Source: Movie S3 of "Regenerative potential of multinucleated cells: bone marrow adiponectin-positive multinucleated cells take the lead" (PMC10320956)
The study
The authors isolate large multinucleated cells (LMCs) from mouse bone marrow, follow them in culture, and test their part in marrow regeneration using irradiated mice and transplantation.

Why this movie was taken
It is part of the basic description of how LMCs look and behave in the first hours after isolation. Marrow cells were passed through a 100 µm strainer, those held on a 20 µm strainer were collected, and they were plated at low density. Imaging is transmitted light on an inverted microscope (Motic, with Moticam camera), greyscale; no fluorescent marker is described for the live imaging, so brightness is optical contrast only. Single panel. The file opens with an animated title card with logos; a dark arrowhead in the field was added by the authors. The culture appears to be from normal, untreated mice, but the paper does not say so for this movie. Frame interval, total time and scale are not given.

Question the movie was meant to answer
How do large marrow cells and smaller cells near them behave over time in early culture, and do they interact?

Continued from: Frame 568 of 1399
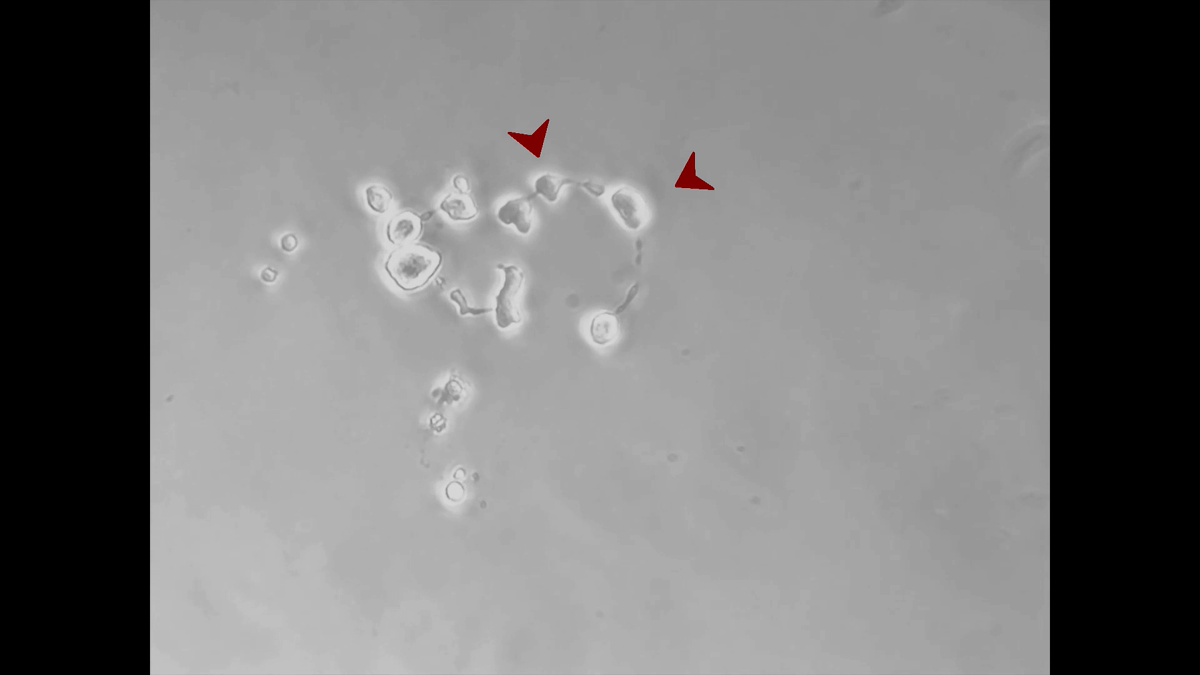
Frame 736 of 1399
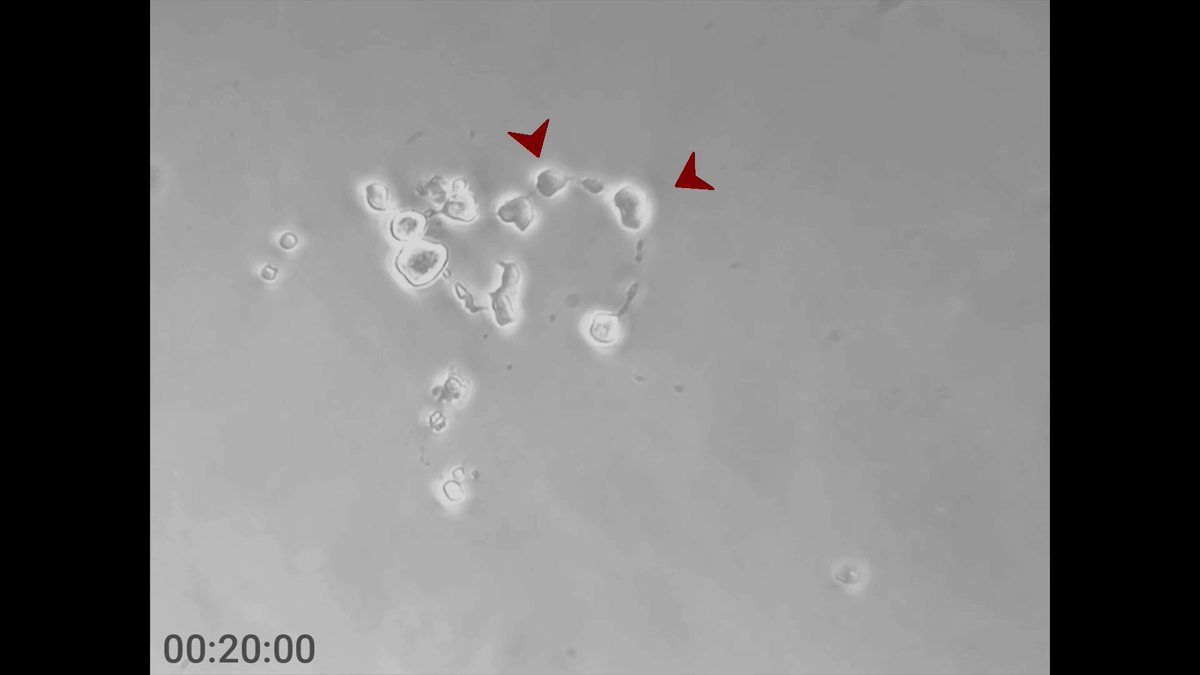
The anchored marrow cells keep contracting and redistributing their contents, and by 00:20:00 the largest cell has turned its slow creep toward the curved cell, by a further eighth or so of its width beyond the shared drift. Its small attached body moves along and now lies against its outline. Uneven adhesion, crawling or pulling by its contacts could each do this. The curved cell has drawn its end knob inward on a shorter, crumpled stalk while its body pinches at the waist, consistent with actomyosin contraction and against reach toward the largest cell.

The tailed cell's body has broadened again and the link to its tip has shortened, so cytoplasm probably moves back and forth along it. The marked cell has become indented, but a narrow gap remains. The third cell's beads still do not visibly bridge the space.

A knobbly body floats in late and slides over the capped cell. It is an arrival from the medium, perhaps a dying cell or clump, rather than an outgrowth, and nothing shows it adhering. No fusion is visible.

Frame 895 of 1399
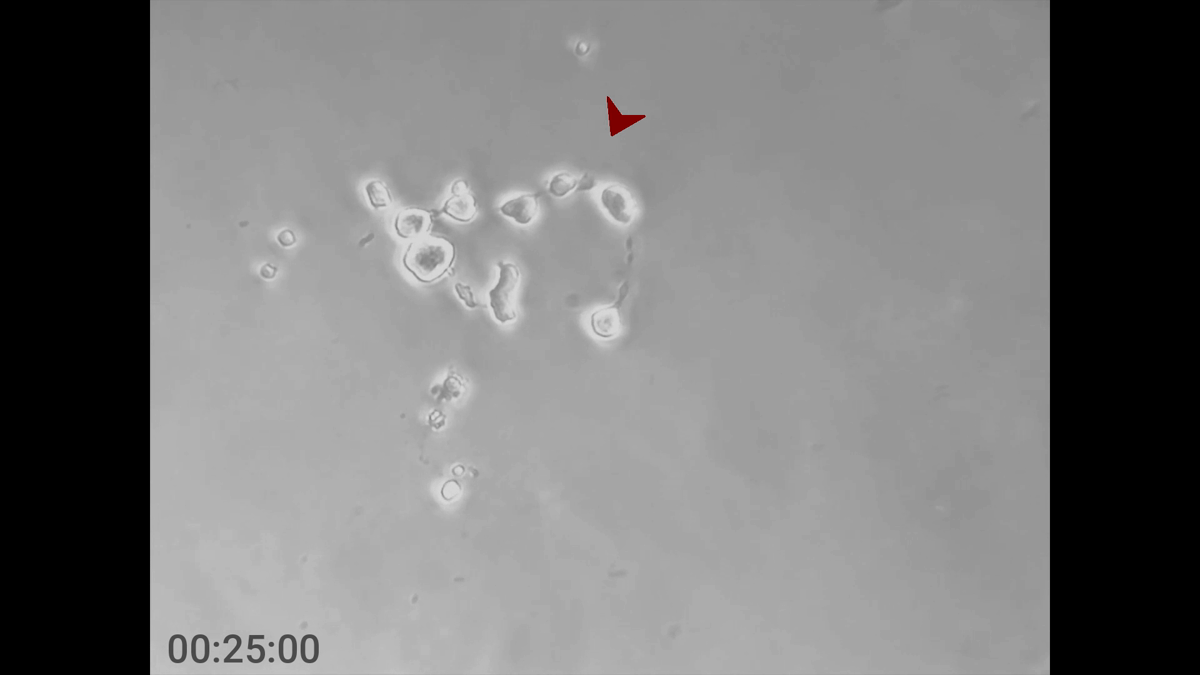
The two marked cells now close on each other, the first clear approach in the movie, mostly in little more than the last minute as the clock shows 00:25:00. After allowing for drift, the tailed cell's body and the rounded cell have both moved inward. The tailed cell's link has shortened and its tip has flared into a wedge close to the rounded cell. Actomyosin shortening along an attached process could pull them together, although active crawling by both cells remains possible.

The third cell's beads shift sideways with the rounded cell while their own cell body does not. They are probably tethered to it by strands too fine to resolve, which weakens my retraction reading. The link to the tailed cell's neighbour has also stretched, as if under tension. The largest cell creeps further toward the curved cell, and its small attached body is now seated in its outline.

The knobbly body slides on past the neighbouring cells and leaves the group within a minute or two, a passing contact only. The marked cells keep separate outlines: near-contact, not fusion.

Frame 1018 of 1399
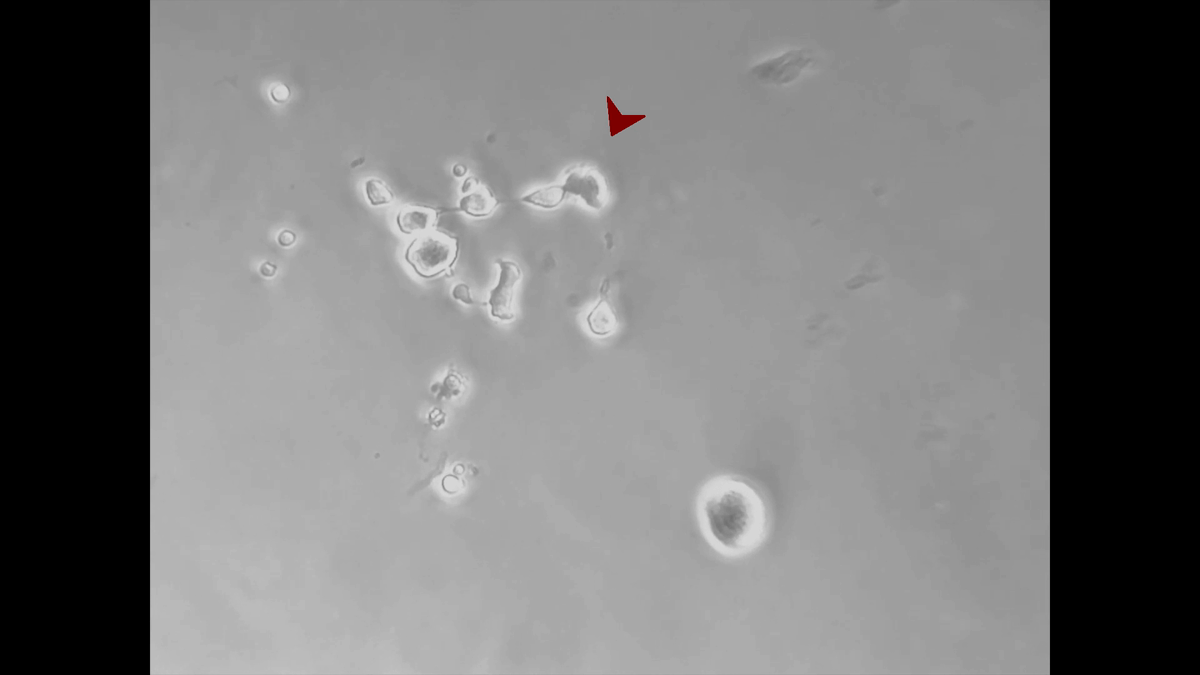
The two marked cells have now met and drawn into one compact, lobed mass, the strongest candidate for fusion so far. The tailed cell's link shortens until its tip and body press against the rounded cell, and the pair then shares an outer outline with no clear internal border. Merging membranes could produce this, but so could strong adhesion, overlap or engulfment; the mass looks dark and thick, so a boundary could be hidden.

The whole chain is probably under contractile tension. The tailed cell's neighbour is drawn along and tapers into a spindle, and the capped cell shifts the same way, joined to it by a faint strand, while its link to the cell behind stretches. The third cell becomes teardrop-shaped with a shorter process, leaving a bead isolated, so its tether has probably thinned or broken.

A larger, granular cell glides past in suspension, and a small round cell drifts in and reaches the capped cell; their steady paths suggest flow rather than crawling.

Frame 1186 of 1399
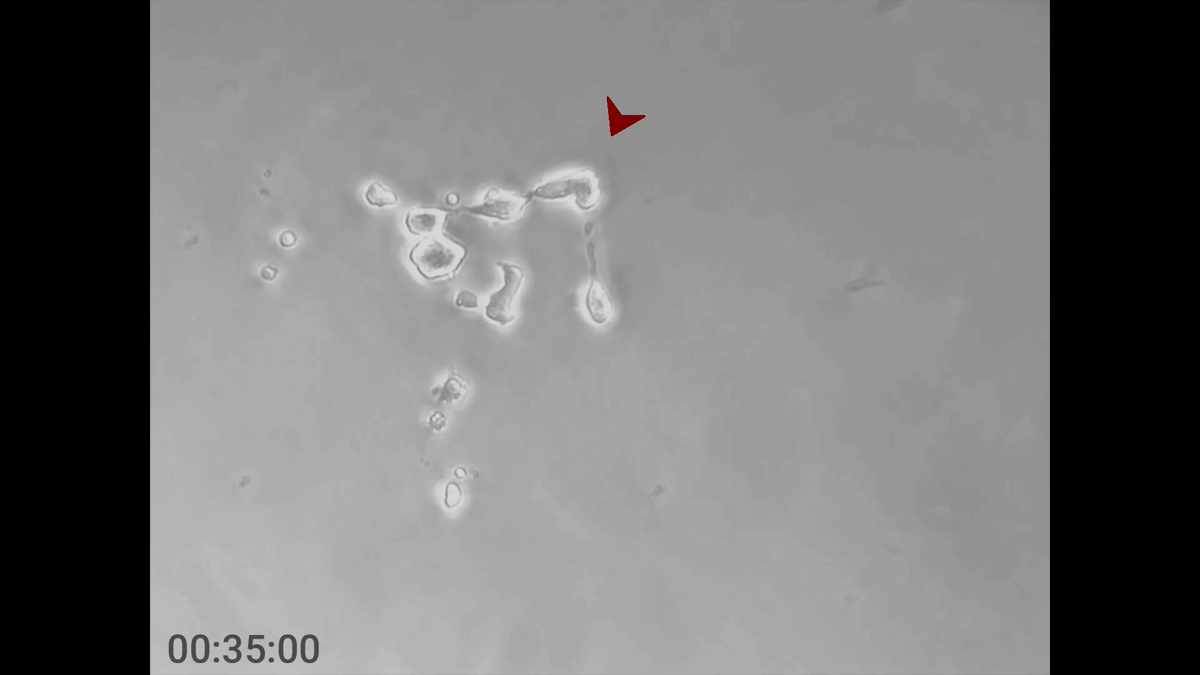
The joined marked pair does not stay seamless: at about 32 to 33 minutes a bright cleft reopens beside the rounded cell, leaving it linked mainly along one edge, and then closes again before 00:35:00. The tailed cell's material meanwhile thins to a wedge against its neighbour. The border lost earlier was therefore probably adhesion or overlap along at least part of the contact, though a narrow cytoplasmic bridge could have persisted. Afterwards all three cells form one elongated, hooked body with an almost continuous outline, which could be a later merger or renewed tight contact. In osteoclast precursors, membrane merger itself takes under a minute, with minutes to an hour of contact before and of reshaping after it (PMC7554939).

The capped cell is drawn toward this body by nearly half its width, tapering at both ends, and its faint strand shortens into a narrow neck. Its rear link persists, which points to cell-to-cell tension, probably from actomyosin.

The third cell's process refills and lengthens quickly midway, reaching near its detached-looking bead, while its body narrows and moves toward the pair. The bead also shifts with the pair, so my view that this tether had probably broken now looks doubtful. The curved cell's stalk fades from view, leaving its knob as a compact separate-looking body.

The small round cell slips around the capped cell and perches by the rear link; the large suspended cell floats away.

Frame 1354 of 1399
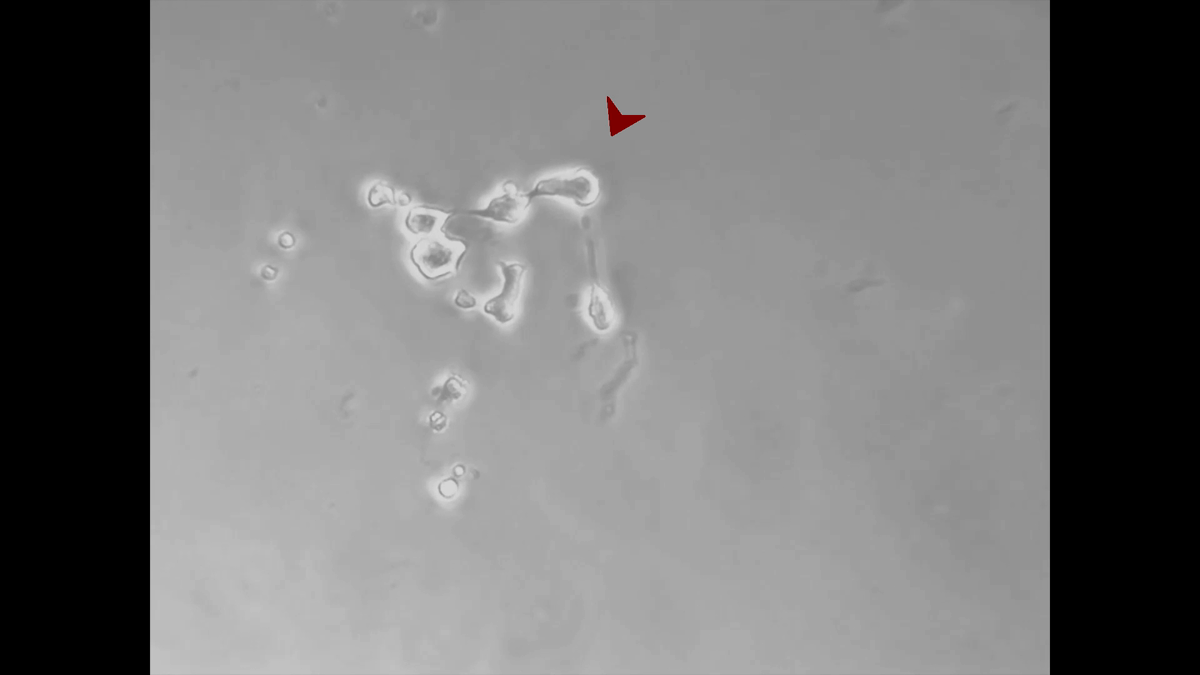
The joined marrow cells are now rounding up as one body, still without separating again just after 00:40:00. Their hook largely straightens into a smooth club whose dark interior extends into the rounded end. Shared cortical tension after membrane merger would do this, but so would tightly adhering cells compacting, so fusion is more plausible yet unproven.

The capped cell keeps its neck to this body and contracts into a compact form, drawing out a longer rear link. The tapering suggests tension from both sides. In the corner between this link and the cell at its far end, a thin, dark sheet with a ruffled edge spreads out, probably a lamella pushed forward by actin. The capped cell's cap stands out as a round knob, possibly a bleb or attached small cell.

The largest cell's small attached body shrinks to a nub and can no longer be made out, probably drawn into its surface, whether it was the cell's own process or a fragment taken up. The third cell's process thins while its body shifts slightly away from the pair; the bead still leaves a gap.

The small round cell travels over several minutes along the rear link to the outermost cell of the cluster, suggesting crawling or rolling with weak adhesion. The outermost cell's near side reshapes against it, but contact does not absorb it. The lowest bright cell also rounds up.

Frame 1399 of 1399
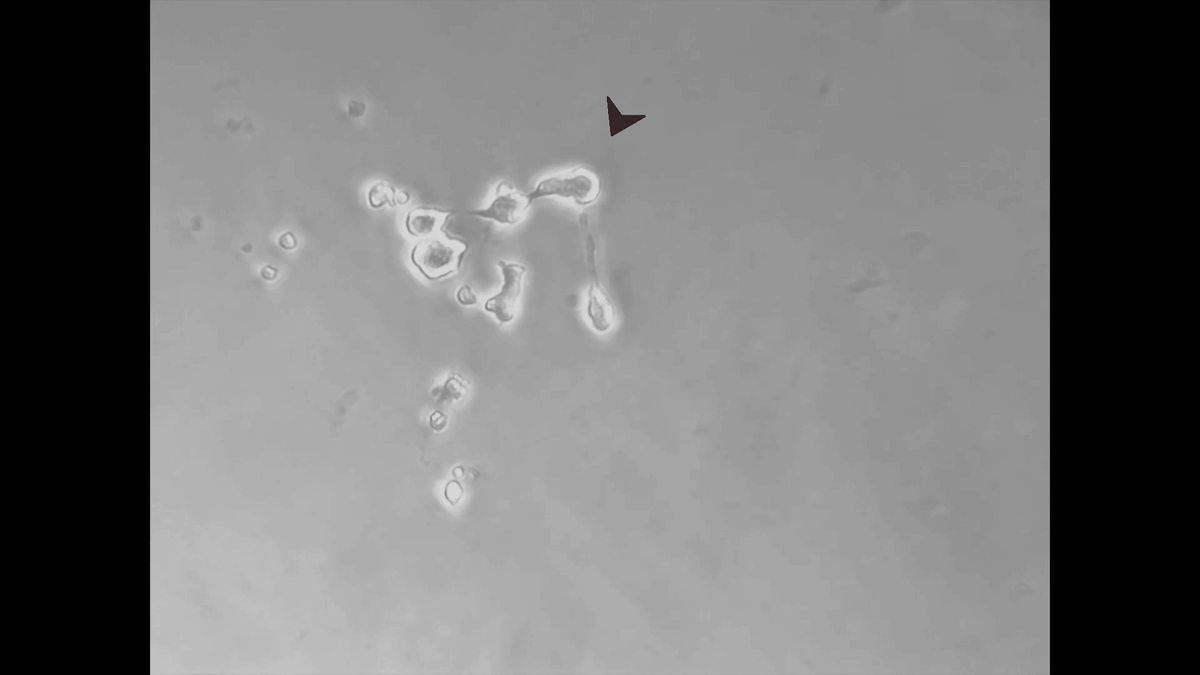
The joined marrow cells end the movie as one stable club, with both neck and rear link of the capped cell intact. Over this last stretch, about a minute and a half at the earlier clock rate, no member of the chain pulls free, so the tension along it is probably balanced by adhesion. The thin sheet beside the rear link also persists. The third cell keeps its process and the gap beyond its bead.

Smaller changes continue: the cap goes from a round knob to a flattened hook, and the lowest bright cell turns from round to pointed, so the rounding I described was not lasting. Cortical contraction or blebbing would explain both. The small round cell stays beside the outermost cell without being absorbed.

Overall, the movie shows separate marrow cells approaching and joining, with a cleft that reopened once and then about nine minutes without another visible split. That is compatible with fusion, but membrane merger, cytoplasmic mixing and shared nuclei remain undemonstrated; a cytoplasmic dye or membrane label would separate fusion from tight adhesion or engulfment.

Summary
Freshly plated mouse marrow cells formed an anchored group connected by thin, swollen processes, which they reshaped and, in places, shortened. Clock readings are taken as hours:minutes:seconds. From 0 to about 20 minutes, most cells stayed in place while processes thickened, thinned and beaded, probably through actomyosin contraction and cytoplasmic flow. The exception was the largest cell, which crept from the start, with the rounded cell pressed against it, and ended displaced by over half its own width. The rounded marked cell became oval by frame 400.

Around 25 minutes, the tailed cell and the rounded cell approached each other. By frame 1018, just under 30 minutes, they formed one lobed mass. A bright cleft reopened beside the rounded cell at about 32 to 33 minutes (frames 1084–1120) and closed again. By frame 1186, after 35 minutes, the tailed cell's neighbour had joined the same body, which compacted into a club that persisted to the end, at about 42 to 43 minutes, with the capped cell held by a neck and a long rear link. Beside that link a thin sheet, probably a lamella, spread from about 37 minutes. Contraction along attached processes probably gathered the cells; membrane fusion is possible but unproven.

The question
Partly. The marrow cells do interact: separate cells linked by processes (frame 130) approach (895), join (1018), partly part and rejoin (1084–1138) and stay together (1186–1399), while the capped cell is drawn toward them. Interaction is selective or chance-dependent, since a large suspended cell drifted past, and the small round cell moved along the cluster to the outermost cell without visibly being absorbed.

The largest cell, the clearest large-cell candidate, crept but merged with no other cell; only a small body at its edge was lost from view by frame 1321, probably drawn into its surface. The movie therefore mainly shows smaller cells joining one another. Fusion is not settled. The reopened cleft shows that an invisible border at frame 1018 did not mean complete merger, and later loss of the border could also reflect tight adhesion, overlap or engulfment. The timing fits fusion without proving it: in osteoclasts the stages before and after membrane merger each last minutes to an hour (PMC7554939), but one cell's transit through another can also last minutes to over an hour (PMC6494422). Nuclear number and cell identity cannot be read, and this is one field.

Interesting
First, the third cell's bead moved sideways with the rounded marked cell across an apparent gap (by frame 895). An unresolved strand, perhaps a nanotube or retraction fibre, may transmit force. Moderate confidence in the shared motion, low in the structure. Membrane dye with confocal imaging, then laser cutting, would test whether the strand exists and carries tension.

Second, swellings on several processes reshaped reversibly within minutes. This could be transport in proplatelet-like extensions or contractile redistribution. Confident in the reshaping, not in its mechanism. CD41 and tubulin labelling, with separate myosin II and microtubule inhibition, would distinguish these.

Third, the curved cell's end knob is drawn in on a crumpled stalk (895); the stalk is last faintly visible near frame 1102, and the knob then remains as a compact, separate-looking body (1399). The cell may have shed a cytoplasmic fragment. Low confidence, because a thin link could be hidden. Membrane and DNA dyes would show whether the body is separate and lacks a nucleus.

